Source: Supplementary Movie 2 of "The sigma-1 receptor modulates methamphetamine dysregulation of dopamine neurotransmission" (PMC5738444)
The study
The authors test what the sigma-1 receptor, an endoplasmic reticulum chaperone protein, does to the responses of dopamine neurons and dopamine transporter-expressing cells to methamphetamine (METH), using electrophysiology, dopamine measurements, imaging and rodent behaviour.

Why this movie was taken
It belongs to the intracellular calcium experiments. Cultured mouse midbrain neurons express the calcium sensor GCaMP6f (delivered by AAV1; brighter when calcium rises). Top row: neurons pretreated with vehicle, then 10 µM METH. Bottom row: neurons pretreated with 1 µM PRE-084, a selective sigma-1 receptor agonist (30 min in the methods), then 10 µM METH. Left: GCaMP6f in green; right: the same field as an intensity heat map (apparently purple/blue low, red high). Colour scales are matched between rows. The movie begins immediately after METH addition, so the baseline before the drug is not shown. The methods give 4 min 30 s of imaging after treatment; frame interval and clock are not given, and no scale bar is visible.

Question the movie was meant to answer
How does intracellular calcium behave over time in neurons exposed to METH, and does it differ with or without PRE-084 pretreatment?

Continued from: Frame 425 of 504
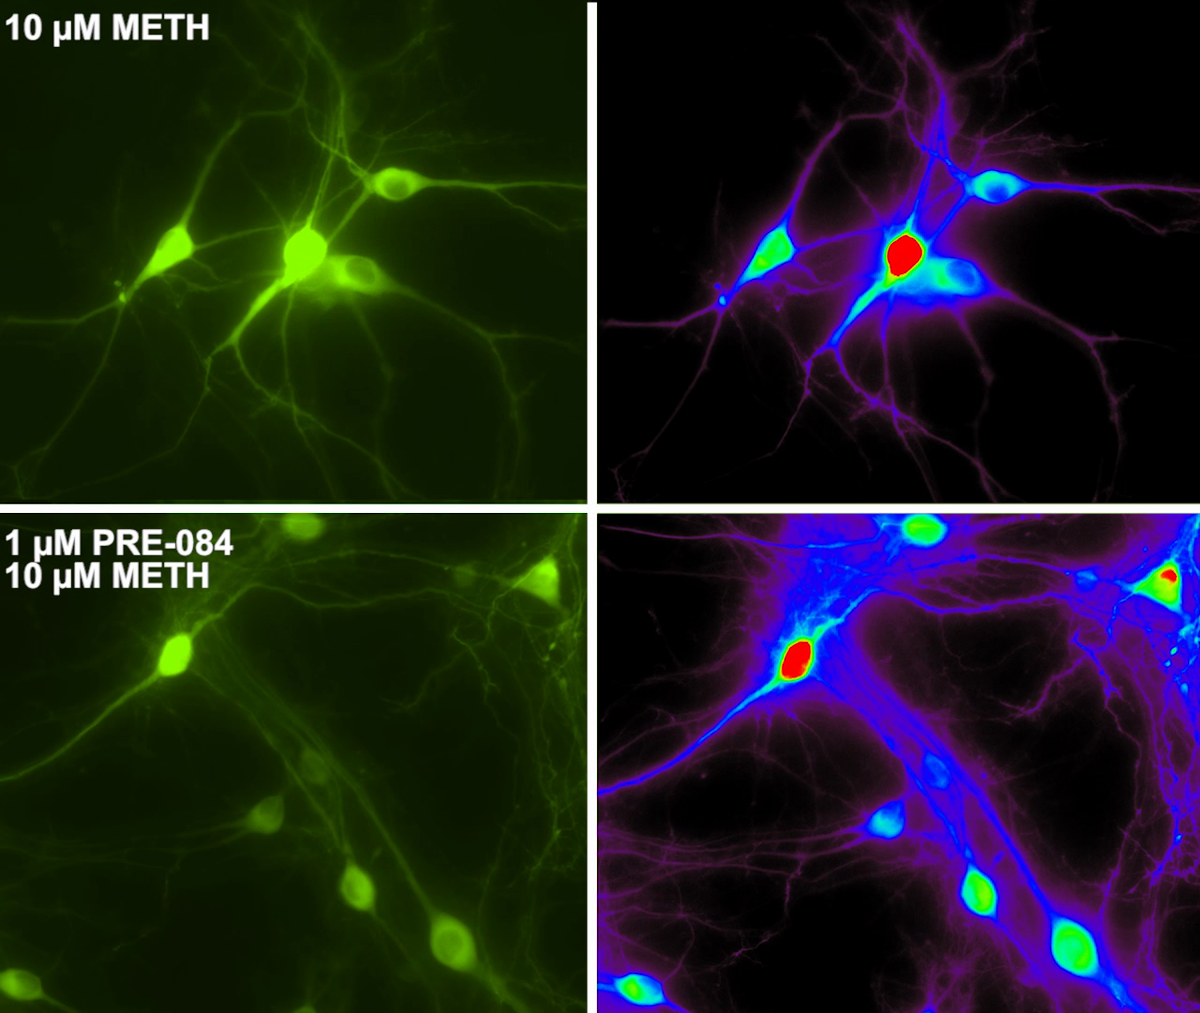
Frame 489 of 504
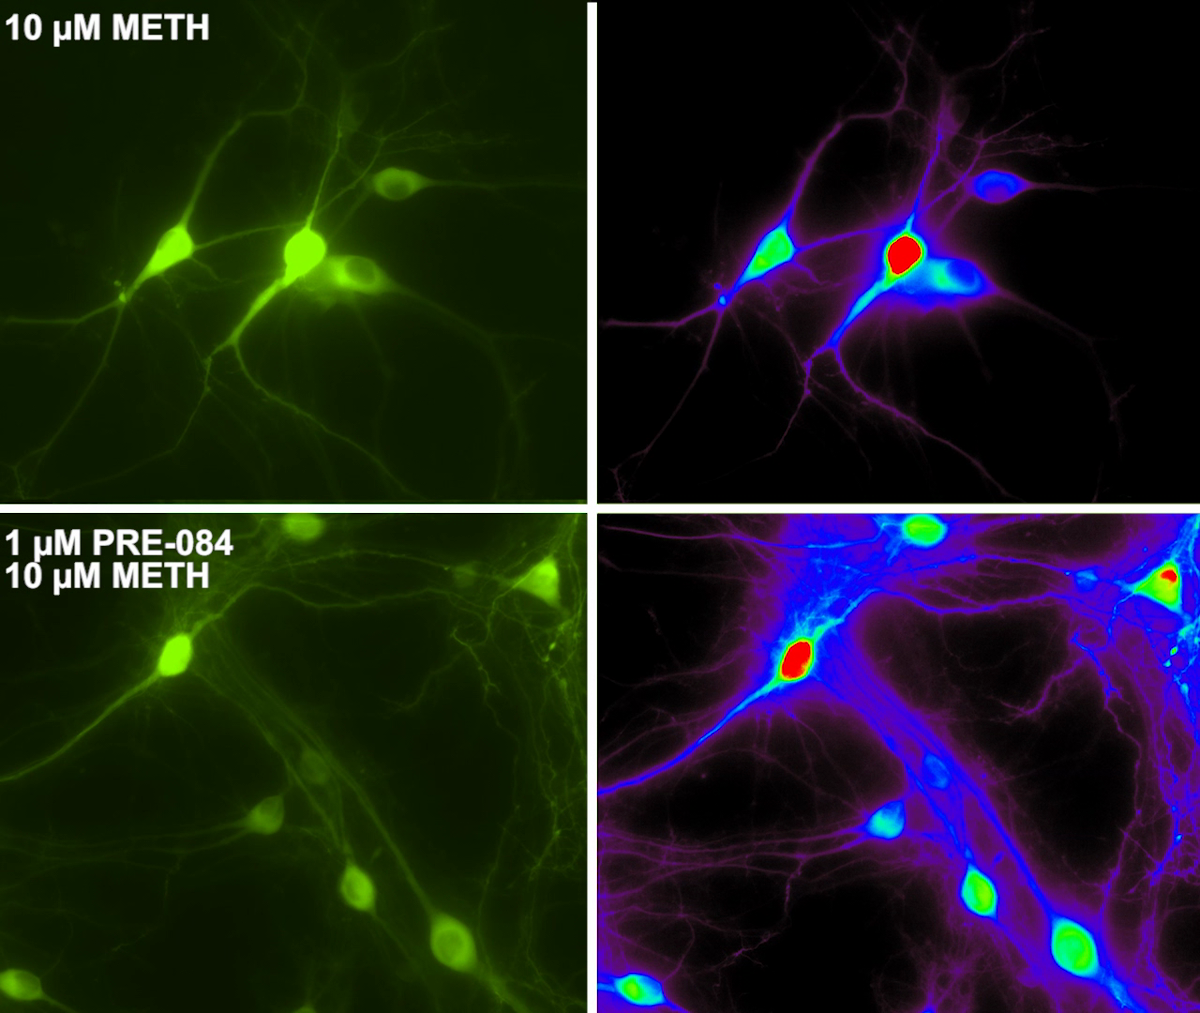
The two partner neurons keep sharing burst onsets, but only the adjoining cell accumulates calcium. After their joint jump they rise together at frames 429, 440, 456 to 458, 467 and 475. The small cell clears most of each load, and its peaks shrink until its cytoplasm is a dim rim around the nucleus and its long process almost disappears. The adjoining soma also clears the first two rises, falling back to near its quiet level, but from about frame 453 its steps add up to a peak near 475, with its curving process visible, before it falls over the last 15 frames.

The brightest cell's proximal dendrite changes little, so glare cannot explain that climb. Shared onsets with different accumulation suggest common input to both, followed by longer firing or slower clearance in the adjoining cell; each cell's own excitability and pumps probably set how a volley plays out.

The far neuron remains steady. In the PRE-084 field, the dim neuron beside the bundle climbs by about 12% in a run of small steps, spaced roughly 5 to 10 frames, and the brighter bundle soma makes similar small steps up to frame 454 before easing down. These fit weak, repeated bursts summing slowly. The large soma also gains a few percent.

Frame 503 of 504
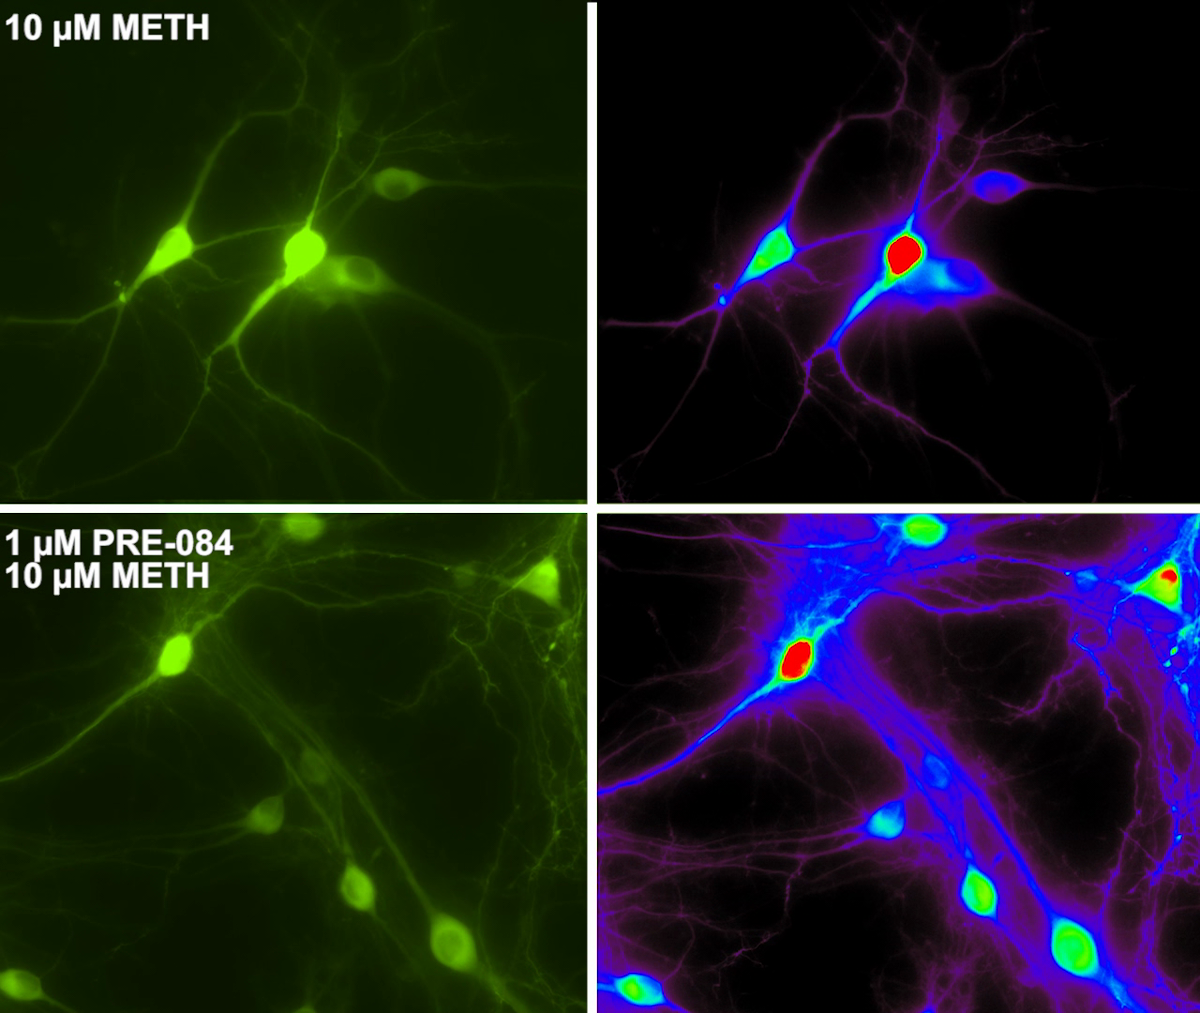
The adjoining vehicle neuron finishes clearing its last calcium load, and the circuit is quiet by the end of this interval. Its soma dims, with minor pauses, from the lit cytoplasm around its nucleus toward its resting level. After the steeper drop before it, this slower tail fits pumps, exchangers and organelle uptake working on a shrinking load once spike-driven entry has stopped. The small cell loses the remainder of its signal too, and the brightest neuron's dendrites barely change.

The far neuron remains steady. In the PRE-084 field the dim neuron peaks near frame 491 and eases back, and the large soma stays at about twice its early minimum. Over the movie, three vehicle neurons showed large, repeated, reversible transients, the brightest also a long early elevation, rather than a lasting rise. The PRE-084 field showed one strong slow transient, one gradual rise and several small or brief events. That is compatible with sigma-1 activation restraining METH-evoked calcium activity, but one field per treatment, with no pre-drug baseline and saturated somata, cannot exclude ordinary differences between cultures.

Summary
Spikes admit calcium through voltage-gated channels, while pumps, exchangers and organelles clear it. METH can increase entry by depolarising dopamine neurons through their transporter (known from other work), yet in comparable GCaMP6f midbrain cultures it lowered total network activity through D2 receptors [PMC6752877]. In the vehicle field, three of four neurons showed repeated, reversible transients. The brightest surged at frame 12, stayed high until about 65 and had recovered by about 95, with weaker episodes near 136 to 160, 200, 254, 293, 312 and 384. Its two partners fired about 35 short transients, mostly together: strong at 25, 78, 163, 220, 297 and 320, fastest between 254 and 328, absent from about 377 to 424, and resuming at 425. They were quiet by frame 503, with a hint of another rise in the last frame. Whole-arbor brightening suggests spike-driven entry.

In the PRE-084 field, several somata dimmed over frames 1 to 14 and the top one recovered abruptly at 15. A bundle soma rose briefly at 105, then made a slow transient (from 217, peak about 255, mostly faded by 297). The large soma at the bundle's far end rose gradually from about frame 25 to the end. The dim neuron and its brighter neighbour made small stepwise rises from 378. Frame intervals are unknown, so these are not seconds.

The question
Partly. With METH alone, calcium rose to roughly 2.5 to 3 times quiet levels in three neurons and fell again each time: compare frames 1, 25, 65, 163, 220, 425 and 503. With PRE-084, the strongest transient roughly doubled one cell's signal (frames 217 to 297), another cell's signal doubled slowly without recovery (frames 25 to 503), and other somata changed by about 25% or less. The fields therefore differ mainly in having large, fast, repeated events or few, slow or small ones. This is compatible with sigma-1 activation restraining METH-evoked activity, but does not show that calcium stayed flat. Nor does the movie identify a mechanism: elsewhere PRE-084 enhanced receptor-evoked, IP3-dependent release from the ER [PMC6326163], while sigma-1 receptors restrained N-type channels [PMC5445107]. One field per treatment, no pre-drug baseline, saturated somata and unidentified cell types prevent attributing the difference to either drug.

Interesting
First, the two partners share a drive that the brightest neuron does not. About 30 of 35 small-cell onsets fall within one frame of an onset in the adjoining cell, against about 10 expected by chance, whereas rises in the brightest neuron precede or accompany them no more often than chance. Compare frames 136 to 155 and 402 to 425. Sure of the pairing, unsure whether it is common input or direct coupling. Test with paired recording, glutamate-receptor blockers and a gap-junction blocker.

Second, the far vehicle soma gained only several percent, slowly, beside active cells (frames 1, 63, 173, 327, 503), though a neurite touching it flashed at 262 to 268. It may lack dopamine transporter or shared input, or its sensor may respond poorly. Fairly sure there were no large somatic transients. Test by staining for tyrosine hydroxylase and transporter afterward, and depolarising the cell with potassium as a sensor check.

Third, the large PRE-084 soma brightened gradually. This could mean slow calcium entry, ER leak or slower clearance. Much of the rise (frames 25 to 91) came with little change in neurite sharpness, so it is probably real; after about frame 330 nearby mesh sharpens and brightens too, so focus drift may add to the rest. Test with a calcium-insensitive reference dye, then tetrodotoxin, channel blockers or ER depletion, with PRE-084-only controls.

